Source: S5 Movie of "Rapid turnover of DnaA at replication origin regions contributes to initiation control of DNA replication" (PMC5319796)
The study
The authors use fluorescence microscopy of living bacteria, including photobleaching recovery and single-molecule tracking, to study how DnaA, the protein that starts chromosome replication, behaves in Bacillus subtilis and Escherichia coli, and how its regulators affect it.

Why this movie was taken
It is part of the E. coli experiments. The cells are E. coli MG1655 making DnaA with YFP inserted within the protein (a functional 'sandwich' fusion, expressed from the native locus). The only signal shown is YFP, in greyscale: brighter means more DnaA-YFP. Illumination is by epifluorescence laser in a continuous stream with 200 ms exposures, so a visible spot represents many molecules, not one. Playback is 5 frames/s, about real time; 100 frames would be about 20 s. There is one panel and no printed clock. A white bar at the top appears to be a scale bar, but its length is not stated for the movie. The caption mentions no drug; related experiments also used rifampicin, and this file is assumed to be untreated.

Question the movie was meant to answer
How is DnaA distributed inside a living E. coli cell, and does that distribution change or stay the same over seconds?

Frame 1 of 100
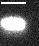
A single E. coli cell carries DnaA-YFP throughout the visible body of its rod, made from the native dnaA locus, so the signal should reflect roughly normal amounts of the initiator. From other work, DnaA is an AAA+ ATPase present at hundreds to a couple of thousand copies per cell. It binds DnaA boxes at the origin, oriC, and at many sites around the chromosome. In its ATP form it assembles on oriC, opens the DNA and helps load the DnaB helicase; Hda with the DNA-loaded sliding clamp, and the datA locus, then promote ATP hydrolysis, while SeqA shields newly copied origins, limiting initiation to once per cycle. Because the chromosome fills much of the cell, DnaA could be spread over the nucleoid, gathered near origins, or exchanging between the two within seconds, and the continuous stream is meant to tell these apart.

At this moment the cell holds abundant DnaA-YFP, with signal filling the rod from pole to pole. The display is saturated, so this uniformity cannot yet be read as an even distribution: nucleoid enrichment or foci at origins could be hidden. As YFP bleaches under the laser, internal differences may emerge, and overall dimming then should not be mistaken for DnaA loss.

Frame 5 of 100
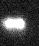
DnaA-YFP is bleaching under the continuous laser, and as the signal falls over about 0.8 s, the cell begins to show where the initiator is most concentrated. The bright zone retracts steadily from one pole and narrows along the flanks, while the opposite end barely moves. A living rod cannot shorten this fast, and DnaA breakdown would take far longer than a second. The receding pole therefore probably held less DnaA to begin with, as expected if much of it sits on a nucleoid that stops short of that pole, though uneven illumination or a tilted cell could do the same.

By the end, a slight waist appears near midcell, hinting at two DnaA-rich regions, possibly separating sister chromosomes. It is seen in only one frame, so it remains tentative. The earlier pole-to-pole filling now looks partly like saturated glow, so it overstated how evenly DnaA was spread. The core is still saturated, so foci or exchange cannot yet be judged.

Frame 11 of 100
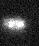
DnaA-YFP now resolves into two rich regions flanking midcell, which strengthens the earlier tentative waist. Over about 1.2 s, a dip near midcell appears on one flank, fills in, then shows on the opposite flank, until by the end a dimmer bridge separates two bright lobes. Two nucleoid lobes or segregating sister chromosomes carrying much of the DnaA would explain this, although without a DNA or membrane marker, origin-centred accumulation or a constricting division site remains possible.

The signal hardly recedes at first, then drops at the fainter pole and along the flanks in the last two frames, consistent with continued bleaching exposing the gradient. The shifting dip could reflect DnaA redistributing, but it lies close to the noise at the edge of saturation. Nor does the two-lobed pattern prove stable binding: molecules could exchange rapidly between DNA sites while whole-cell bleaching leaves their average distribution unchanged.

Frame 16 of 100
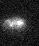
DnaA-YFP probably shifts its balance within this cell in under a second, since bleaching alone should dim both lobes together. The accumulation on the side of the fainter pole leads first, with a clear gap near midcell. A bright patch then appears closer to that pole, and both sides break into smaller patches. Over the last 0.4 s this half slips from about 52% to 42% of the cell's signal, leaving one small spot amid weaker signal, while the opposite lobe becomes the strongest.

The shift is modest, about a tenth of the signal, and it needs only a minority of DnaA molecules, probably hopping between DnaA boxes and nonspecific DNA, to move across or reappear. Chromosome segregation is far too slow to explain it. Photon noise, which matters more as YFP bleaches, or focus drift may account for the finest spots, and one change of dominant side is not an oscillation. The patch near the fainter pole weakens my earlier reading of that end as persistently DnaA-poor, and the two lobes now look less like fixed sister-chromosome territories.

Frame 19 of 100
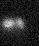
DnaA-YFP shifts its balance back toward the half near the initially fainter pole, so the two sides have now traded dominance again. The change is abrupt: within about 0.2 s both lobes are bright and nearly merged, then the opposite lobe leads, and in the last 0.2 s it loses about a quarter of its signal while its partner gains about as much and the midcell gap reopens. The whole cell stays equally bright across that last step, so this looks like an exchange between halves and not bleaching of one of them; synthesis or breakdown is far too slow.

By photobleaching recovery in other E. coli, tagged DnaA diffuses at about 0.3 µm²/s, slowed roughly tenfold by DNA binding (PMC11765206). At that rate a molecule needs one to two seconds to cover a micrometre, but in 0.2 s some near midcell could cross and rebind in the other lobe.

The share that changes sides is about an eighth of the signal, large for random diffusion of a big pool but easier to reach if bleaching has left fewer fluorescent molecules; focus and cell tilt also remain possible. Two reversals do not establish a rhythm. The returning gap revises my last note: the lobes may be lasting nucleoid regions whose DnaA occupancy fluctuates.

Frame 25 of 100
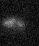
DnaA-YFP keeps its two accumulations through this interval, while the balance between them changes from one 0.2 s exposure to the next. The half near the initially fainter pole holds up to 60% of the signal at the start and generally stays ahead. Its partner draws level, once slightly passing it, and then falls back, and the midcell gap fills and reopens. This supports two lasting nucleoid regions with variable DnaA occupancy, and a clear alternation is not seen here.

Within the leading half, DnaA spreads and tightens, but its densest point stays in nearly the same place, roughly a third of the way along the cell. A lasting feature probably holds it there: a dense part of the nucleoid, or a cluster of DnaA boxes such as oriC. The patch's changing brightness would then come from molecules binding and leaving this site, though photon noise or defocus could also sharpen or blur it from one exposure to the next.

The late drop affects both lobes and removes about a fifth of the signal in one exposure, steeper than the preceding bleaching, so a focus change or brief dark states of YFP may contribute; it is not evidence of DnaA loss. My earlier "traded dominance" may partly have been this flicker.

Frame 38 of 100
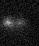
DnaA-YFP keeps gathering, spreading and regathering over the nucleoid region, now in swings larger than pixel noise. It first condenses into a compact patch in the half near the initially fainter pole, which then holds about 62% of the signal. About 0.4 s later no patch stands out and DnaA spans both halves. The partner lobe leads for roughly a second, with about 60% at most. The first half then takes the lead again and ends with a dense patch and a midcell gap.

The dense patch re-forms in nearly the same place as before, within about a tenth of the cell's length, and a weaker remnant stays there even while the partner leads. This points to a preferred site on the chromosome, perhaps oriC or the densest part of one nucleoid lobe, that DnaA repeatedly fills and leaves. It does not look like a single stable assembly, because its share changes so much.

Permanent bleaching cannot brighten a lobe again. However, the whole cell brightens by about a third as the lead returns, which moving molecules around cannot do. Some molecules must re-enter focus or recover from a dark state, as YFP can blink on its own (PMC4571581), alongside any release and rebinding.

My last note leaned too far toward flicker: dominance does change sides here, but with unequal durations, so a regular oscillation remains unproven.

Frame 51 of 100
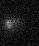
DnaA-YFP shifts from one half of the nucleoid region to the other and back in about 2 s. Within 0.4 s the half near the initially fainter pole shrinks to a small patch while its partner takes the lead, and 0.2 s later the patch is gone and the partner holds about 70% of the signal. DnaA spreads back across midcell over the next 0.4 s. By about 1.2 s the first half has its compact patch again, in the same place as before. It keeps the patch apart from a brief even moment, and at the end it holds nearly 70% while the partner has sunk low.

During the outward swing the first half loses more than half of its signal while the partner gains about half as much again, and the cell dims only slightly. Movement from one half to the other explains this better than bleaching or uniform defocus, though a rocking cell could mimic it. Short-lived binding probably lets molecules leave and be recaptured elsewhere on the DNA. With many molecules already bleached, chance differences in where the rest bind could produce part of the swing.

The return goes to the same site, so the behaviour fits a preferred site that empties and refills at least as well as an alternation between two equal ends. The spread phase fills midcell, so my "two lasting regions" may instead be one continuous nucleoid.

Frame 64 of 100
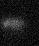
DnaA-YFP disperses over the nucleoid region, gathers again, then disperses, this time without its partner half taking the lead. Within 0.4 s the compact patch near the initially fainter pole gives way to signal across both halves. That half then leads for about 2 s, usually with 55–65% of the signal. Its patch forms, spreads and re-forms several times, with one nearly even moment, before a tight bright spot appears. One exposure later the spot is gone and the region is filled almost evenly.

Each clear patch re-forms at the same place as in the earlier intervals, about a third of the way along the cell. That recurrence suggests a site that keeps recapturing DnaA, perhaps a cluster of DnaA boxes at oriC or a dense nucleoid lobe, whose occupants exchange quickly. A focus shift could also blur the spot away in one step.

The cell does not dim over this interval and even brightens slightly, so dark-state recovery or refocusing of YFP now balances bleaching, and brightness alone cannot count molecules. Because DnaA keeps returning to the same half, my last note's doubt about two equal ends grows, although a very brief swap could be missed.

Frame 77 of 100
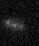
DnaA-YFP spreads, then gathers again, this time into several separate patches. From near-even filling, the signal leans slightly toward the partner half within about 0.4 s, then becomes diffuse and faint for roughly another second. A compact patch then forms in the half near the initially fainter pole and holds nearly the same place for about 0.8 s. This is also where that half's earlier patches formed. A second forms near midcell and remains at the end, when a weaker third is visible toward the far end.

Because the first patch recurs at one place after a diffuse phase, noise alone is unlikely: DnaA is probably recaptured at a DnaA-box-rich or DNA-dense site, perhaps a copy of oriC, although no origin marker tests this. The midcell and far patches are newer and weaker, and with fewer fluorescent molecules left, chance clustering weighs more for them. The cell brightens by about a quarter as the patches form, so refocusing or recovery of dark YFP also contributes.

My two-half description now looks too simple: DnaA can share itself among several sites at once, so the lean to one side and back shows exchange, not a clear two-ended oscillation.

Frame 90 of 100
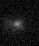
DnaA-YFP gathers in one half of the nucleoid region, spreads, gathers there again, and then crosses to the other half within about 0.4 s. First, over about 0.8 s, the patch near the initially fainter pole and its midcell neighbour intensify. The end patch then takes the lead, and its half holds nearly 70% of the signal. DnaA spreads back so that the halves are about even for 0.4 s, and the first half recovers the lead with about 66%. One exposure later the signal is even. One more brings a bright patch just past midcell in the partner half, which now holds over 60% and keeps the lead to the end.

During this last crossing the cell's total signal hardly changes while one half loses what the other gains. Movement of DnaA from one stretch of DNA to another therefore explains it better than bleaching, refocusing or blinking, although a tilting cell remains possible. Molecules probably release from one region and are recaptured in the other. A modest number of unbleached molecules binding briefly could swing this far partly by chance.

My last note discounted alternation too strongly: the lead does change sides again. But the first half led twice in a row before the crossing, so a regular oscillation is still not shown, and the mechanism is not visible.

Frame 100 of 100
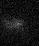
DnaA-YFP releases from the patch it had just formed in the partner half and spreads over both halves of the nucleoid region within 0.4 s. At about 0.6–1 s the signal is faint and spread, leaning only slightly toward the half near the initially fainter pole. At 1.2 s a patch stands out in the partner half, which then holds about two thirds of the signal, but the balance is lost in the next exposure. By 1.6 s both halves hold DnaA with a midcell gap, and by 2 s the partner half again has the brightest spot, amid signal bridging midcell. The patch in the other half, which recurred at one place through most of the movie, does not re-form here.

The cell brightens by more than a third with the 1.2 s patch, so recovery of dark YFP or refocusing probably contributes to it, alongside unbinding and recapture on the chromosome. With so few unbleached molecules, chance placement and noise now rival most of these differences. Loss of the recurring patch may likewise be chance, and need not mean DnaA has slowed or left that site.

Across about 20 s, this cell's DnaA distribution looks dynamic, repeatedly gathering, spreading and changing sides within about 0.4 s to two seconds. The swing here again reverses quickly and adds no fixed period, so irregular exchange with one favoured site describes the movie better than a steady oscillation. The mechanism is not shown.

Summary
DnaA binds DnaA boxes at oriC and around the chromosome, and in its ATP form opens the origin. In this cell, the DnaA-YFP signal initially saturates the rod, hiding its arrangement. Bleaching exposes two DnaA-rich regions flanking midcell by about 2 s, probably over one bilobed nucleoid or two separating ones. From about 3.6 s the densest patch in one half keeps re-forming at the same place, a third of the way along the cell, until about 17.4 s. Between these gatherings DnaA spreads, or the other half leads, most strongly at 8 s with about 70% of the signal. Several patches coexist near 15 s. A rapid crossing to the other half follows at 17.2–17.6 s, and at 19.8 s only a weak spot remains amid diffuse signal.

Bleaching explains the overall dimming but not the regathering. DnaA probably unbinds and is recaptured elsewhere on DNA within a second or so. Total brightness also rises at times by a third or more, so YFP dark states or focus changes must add to the flicker.

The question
Partly answered. DnaA occupies much of the central cell but is uneven, and its distribution changes within about 0.4 to 2 s around one favoured site. In frames 18–19 and 87–89 one half loses what the other gains while the total hardly changes, which supports real exchange; frames 38–41 nearly do. A static assembly holding most DnaA does not fit, but a fixed site that rapidly exchanges DnaA does. The halves' balance is correlated from one exposure to the next but hardly beyond 0.4 s, and no period stands out above chance, so a true oscillation is neither shown nor excluded. Saturation hides the first second or so and clips the brightest parts until about 3.4 s; the late signal is close to noise. One cell, no DNA or origin marker, and possible tilt limit the conclusion.

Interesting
1. From frame 19 to 88, the densest point of one half lies within about 8% of the cell's length of a single place in about 83% of frames, against 20–35% if molecules were scattered at random. It could be an oriC copy, another box-rich locus such as datA, or a dense nucleoid lobe; in other E. coli, DnaA maxima tend to overlie the nucleoid's (PMC11765206). High confidence in the site, low in its identity. Test: label oriC and datA in a second channel, then delete datA.

2. The signal swings between halves, from about 30% to 70%, far faster than the Min oscillation of about 40 s (PMC2749335). The scatter is about what 40 independent fluorescent molecules would give, so cooperative movement is not required. In a faster movie of the same fusion, one tracked spot appears from darkness, lingers most of a second, then moves into the other half of the cell. Moderate confidence in the exchange, low in any rhythm. Test: autocorrelate half-cell signals in many cells at lower bleaching, with an inert fluorescent protein imaged alongside and DNA-binding or ATPase mutants of DnaA.

3. A midcell gap repeatedly reopens but sometimes fills. DnaA may follow two nucleoid lobes, with unbound molecules crossing between them. Moderate confidence in the gap, low in its cause. Test: image a nucleoid marker such as HU alongside DnaA, and bleach one half.

